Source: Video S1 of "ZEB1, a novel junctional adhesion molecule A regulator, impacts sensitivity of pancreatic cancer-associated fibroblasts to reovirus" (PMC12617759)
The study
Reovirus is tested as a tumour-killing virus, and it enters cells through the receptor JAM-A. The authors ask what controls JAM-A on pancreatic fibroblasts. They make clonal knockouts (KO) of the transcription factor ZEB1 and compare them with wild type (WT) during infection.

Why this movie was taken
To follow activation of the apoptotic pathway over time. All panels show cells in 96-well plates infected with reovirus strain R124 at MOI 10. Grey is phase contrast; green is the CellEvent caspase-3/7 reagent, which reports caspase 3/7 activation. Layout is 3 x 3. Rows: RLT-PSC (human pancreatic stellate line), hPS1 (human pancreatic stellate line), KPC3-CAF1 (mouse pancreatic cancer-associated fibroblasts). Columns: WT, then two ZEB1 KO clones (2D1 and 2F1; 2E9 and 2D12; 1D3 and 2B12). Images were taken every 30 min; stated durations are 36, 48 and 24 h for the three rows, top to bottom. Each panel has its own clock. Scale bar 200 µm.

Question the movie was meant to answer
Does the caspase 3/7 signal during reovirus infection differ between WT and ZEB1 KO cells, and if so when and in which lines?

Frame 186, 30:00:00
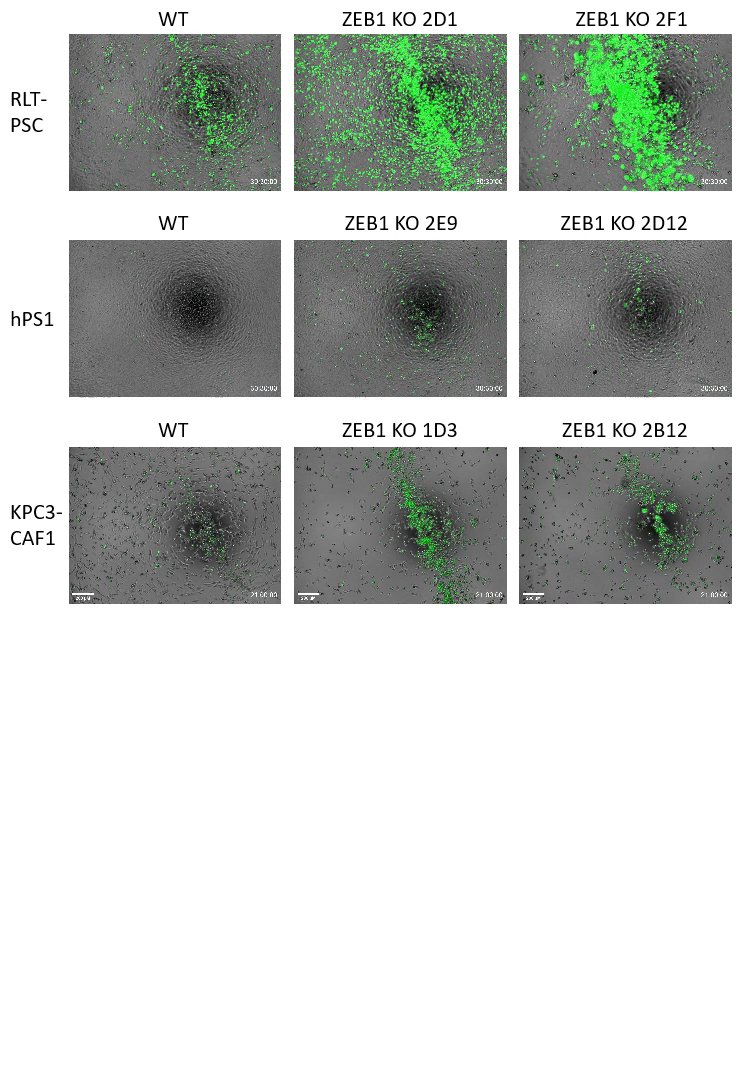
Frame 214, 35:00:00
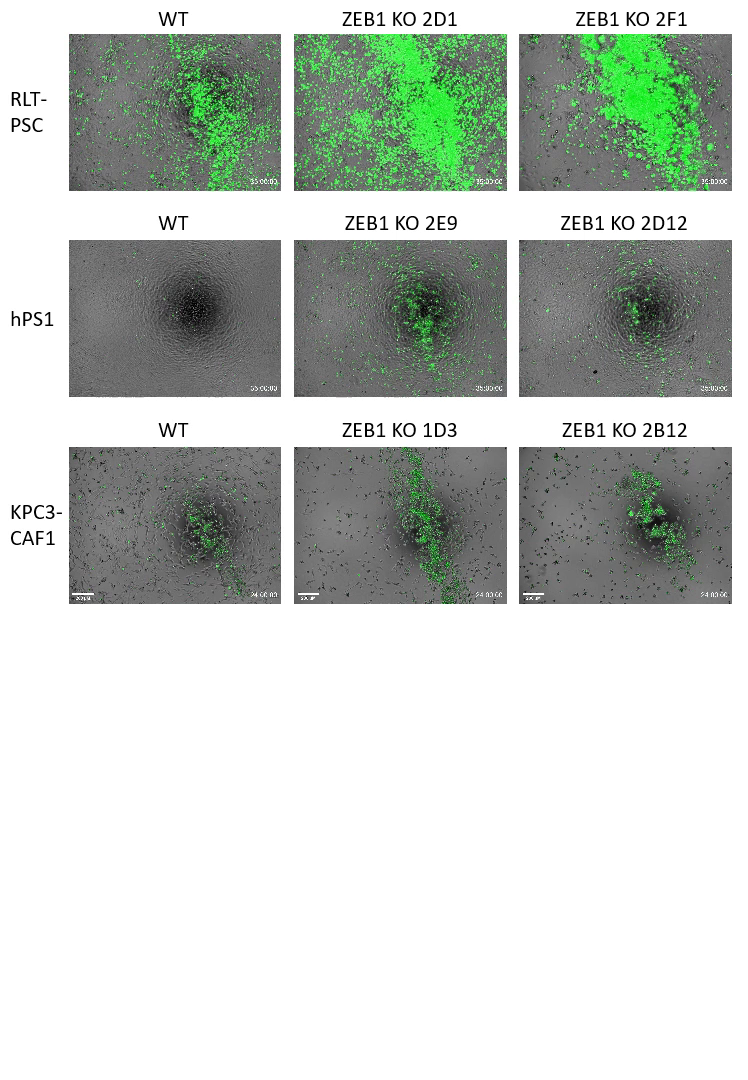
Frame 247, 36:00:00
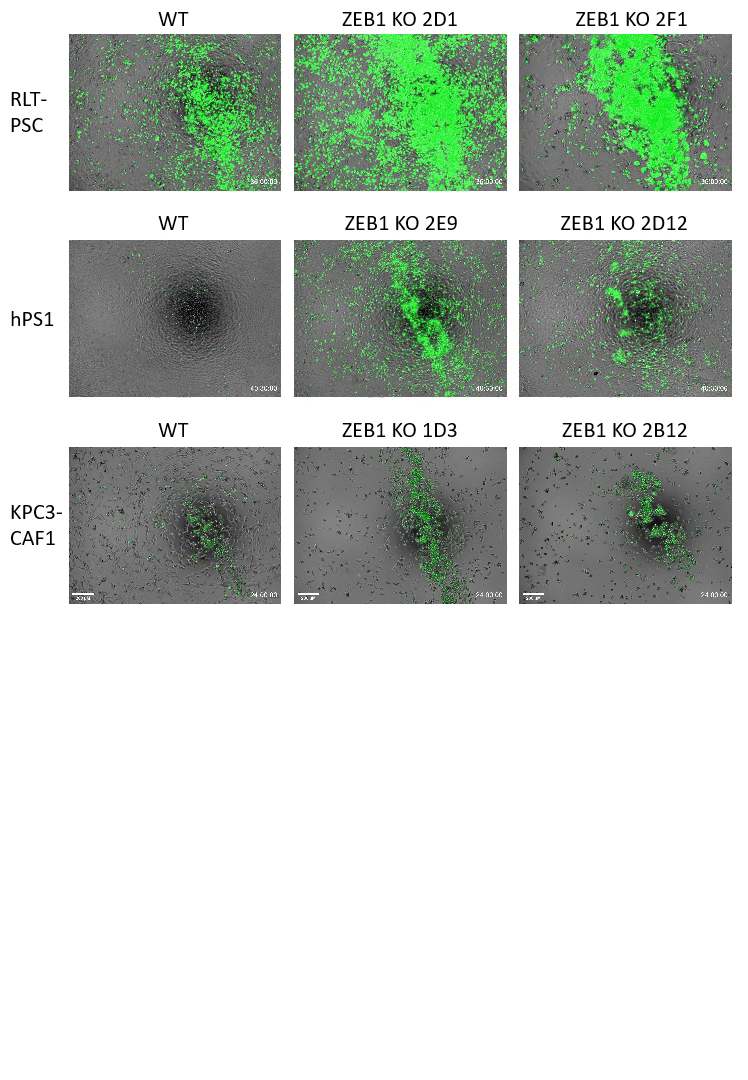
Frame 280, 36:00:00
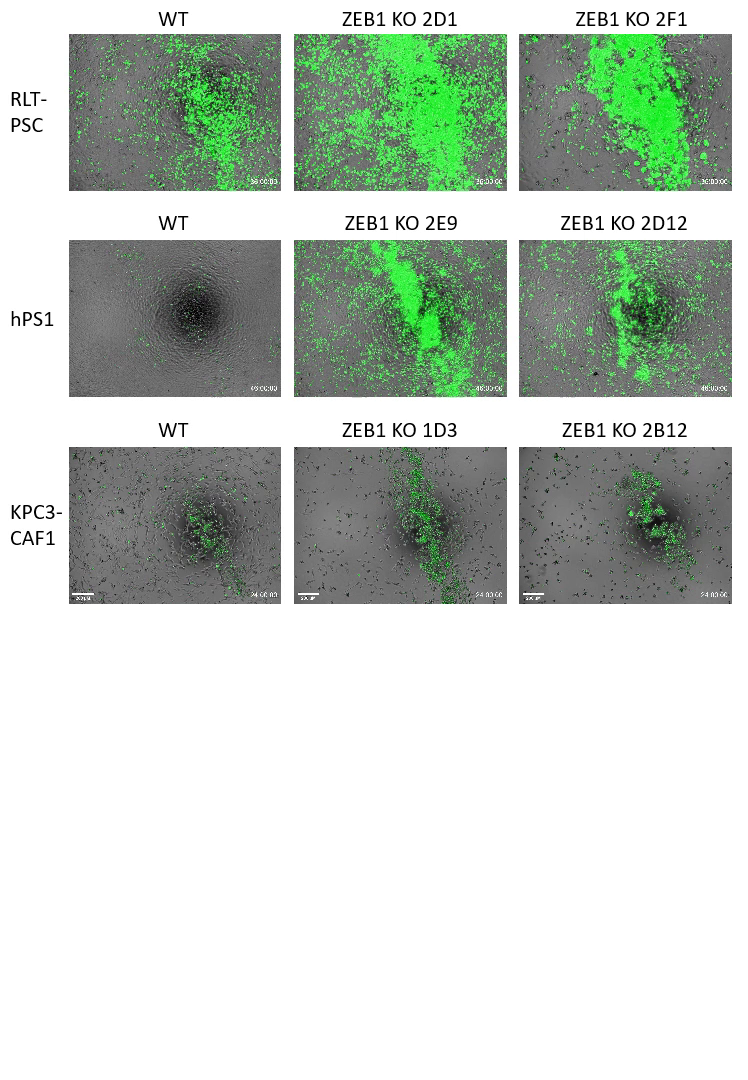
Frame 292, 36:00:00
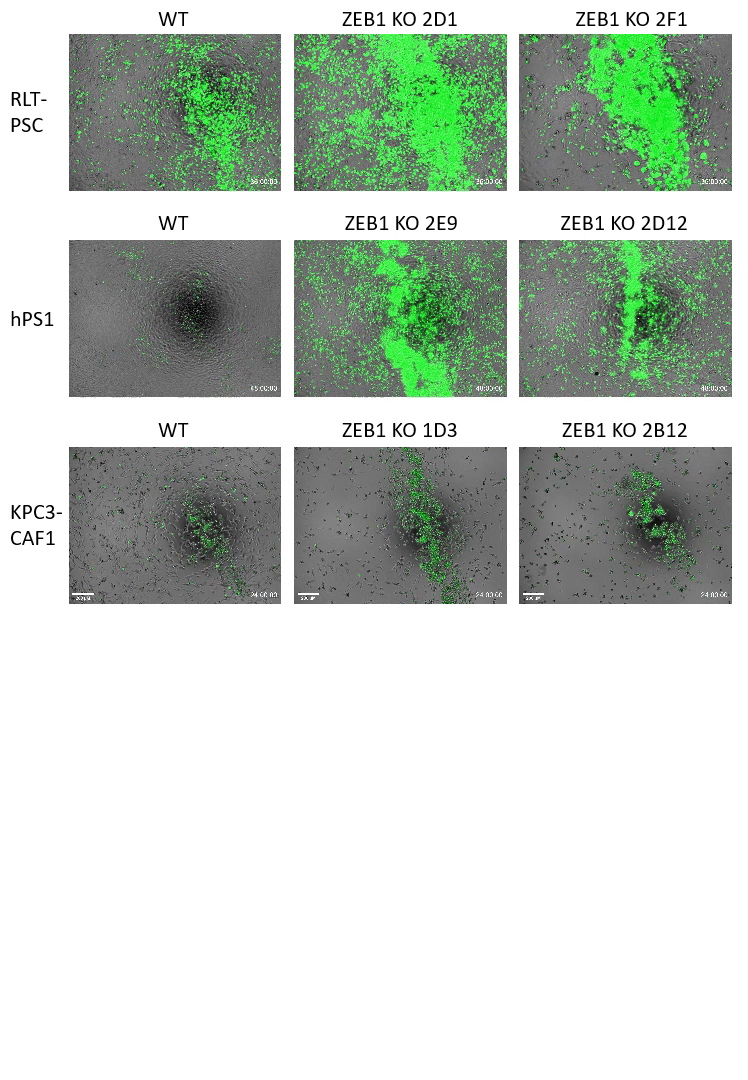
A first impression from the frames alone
Late, stationary, enlarging caspase-positive patches in an otherwise silent wild-type layer. Seen: hPS1 WT stays nearly silent for about 36 h on its own clock. It then gains a few small patches that keep their places and grow to about 1% of the field by 48 h. The knockouts' positives, by contrast, gather in clumps that move from hour to hour. Known: hPS1 was reported as JAM-A-negative and resistant (PMC9750869). Inference: rare permissive cells, or JAM-A-independent entry, may seed local spread to neighbours, so this would be plaque-like infection in a line thought to exclude the virus. Local stress, or debris settling and sticking, could look the same.

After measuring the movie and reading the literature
Early dying cells foretell later death patches
In one well of fibroblasts reported as not susceptible to reovirus, patches of dying cells appear after about 38 hours, often where single cells had died a day earlier, a two-step pattern that fits local virus spread but was filmed without an uninfected well.

No mock-infected well, viral stain or antibody block exists for this field, and there is one hPS1 wild-type well. What follows is a pattern; its cause is inferred.

The hPS1 line lacks detectable JAM-A, reovirus's entry receptor, and the paper calls it not susceptible. Yet caspase-positive spots rise from five or fewer before 32 h to 103 at 48 h. They are grouped: outside the dark centre, close pairs exceed a radius-preserving null 3.6-3.9 times, against 0.9-2.3 in the eight other panels; with stricter pairs 2D12 comes near. New positives appear at half the chance distance from older ones (149 spots, ratio 0.50), against 0.71-1.05 in the other eight. This local recruitment is the firmest result.

The recheck added an earlier step. The well is not silent before 36 h: single cells turn positive from 6 h. Of 17 such events seen at least twice between 6 and 22 h, the surroundings hold 1.55 late spots per unit area against 0.70 by chance (P = 0.002); among 8 seen three times or more, 5 lie in later patches and 3 lie where nothing follows. The 6-14 h window alone is not significant, and this test was devised after seeing the patches. Four of six patch sites outside the centre had such a forerunner, 23-30 h before holding five spots. Knockout cells infected at time 0 begin to rise at 8-14 h and steeply from about 28-32 h, so a second infection cycle fits. This reverses my draft's timing argument.

Rare entry followed by local spread is therefore likeliest (about 55%). The same laboratory reported that JAM-A is not strictly necessary for entry. Against it, sigma3 is not visible on the day-2 blot, and expanding fronts are not shown. Fragile or crowded sites could also place early and late deaths together (about 25%); dark specks precede the green patch at one of five sites. Settling debris (10%) remains possible, especially for the third of spots in the centre.

The first reader's contrast with moving knockout clumps fails: 30 min retention is 0.63 against 0.62 and 0.62.

Fig. 5F prints this field with the patches visible, while Fig. 5G draws WT flat on an axis too coarse to show them. Passages read do not mention them. New here is the space-time order in a receptor-negative line; infection of JAM-A-negative fibroblasts itself is known (PMC9750869). A clean mock well and sigma3-positive patches would make it matter.

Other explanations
(a) Locally fragile or crowded sites dying without virus, or from dye and imaging: about 25%. For: no mock; would also make early and late deaths share sites. Dark specks in the upper-left patch exceed its ring before the green patch (0.28% v 0.07% at 20 h, 0.63 v 0.14 at 28 h). Against: in the other four patches there is no consistent excess before 40 h, and dark specks rise with the green. (b) Debris settling and sticking: about 10%. For: a third of spots lie in the centre, some along the diagonal where floating green gathers in KPC WT; retention cannot prove attachment (KPC WT stripe 0.43, off-stripe 0.42). Against: lower-left and right-edge patches are off that line and hold their sites. (c) Virus clumps giving a local high dose, or local killing signals around infected cells, without a second infection round: about 8%; untested. (d) Display or compression artefact: about 1%; same patches in printed Fig. 5F. (e) Adapted JAM-A-independent variants as sole cause: about 1%; jin-3 needed six blind passages.

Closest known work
PMC9750869 (opened by passages): nearest. Same laboratory, hPS1 and R124. Same: JAM-A facilitates but is not strictly necessary for entry; sigma3 and S4 in JAM-A-negative human and mouse fibroblasts. Differs: bulk assays, hPS1 called naturally resistant to virus-induced death, no space-time account of foci in the passages read. Left as new: early single deaths marking later patches in hPS1 WT. PMC3480499 (opened by passages): wild-type T3D gives no sigma3 staining in JAM-A-negative U118MG; mutants arise by passage. Differs: other cells, selection. PMC13098276 (opened by passages): T3D in JAM-A-poor mouse breast cancer cells replicates less without JAM-A; bulk readouts. PMC3185941 (search result only): p53 stabilisation enhances reovirus apoptosis and spread. PMC12617759 is the source.

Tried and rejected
Frozen frames: rejected for this row. Double detection and threshold: rejected as causes of clustering. Radial pooling: rejected as whole cause by the null and by excluding the centre. Clustering common to any well at low spot number: rejected, with 2D12 the nearest. Moving-knockout contrast: not supported. Retention as proof of attachment: abandoned. Advancing front: not shown. My draft's 'too fast for spread' argument: withdrawn. Dark debris preceding all patches: seen in 1 of 5 sites only.

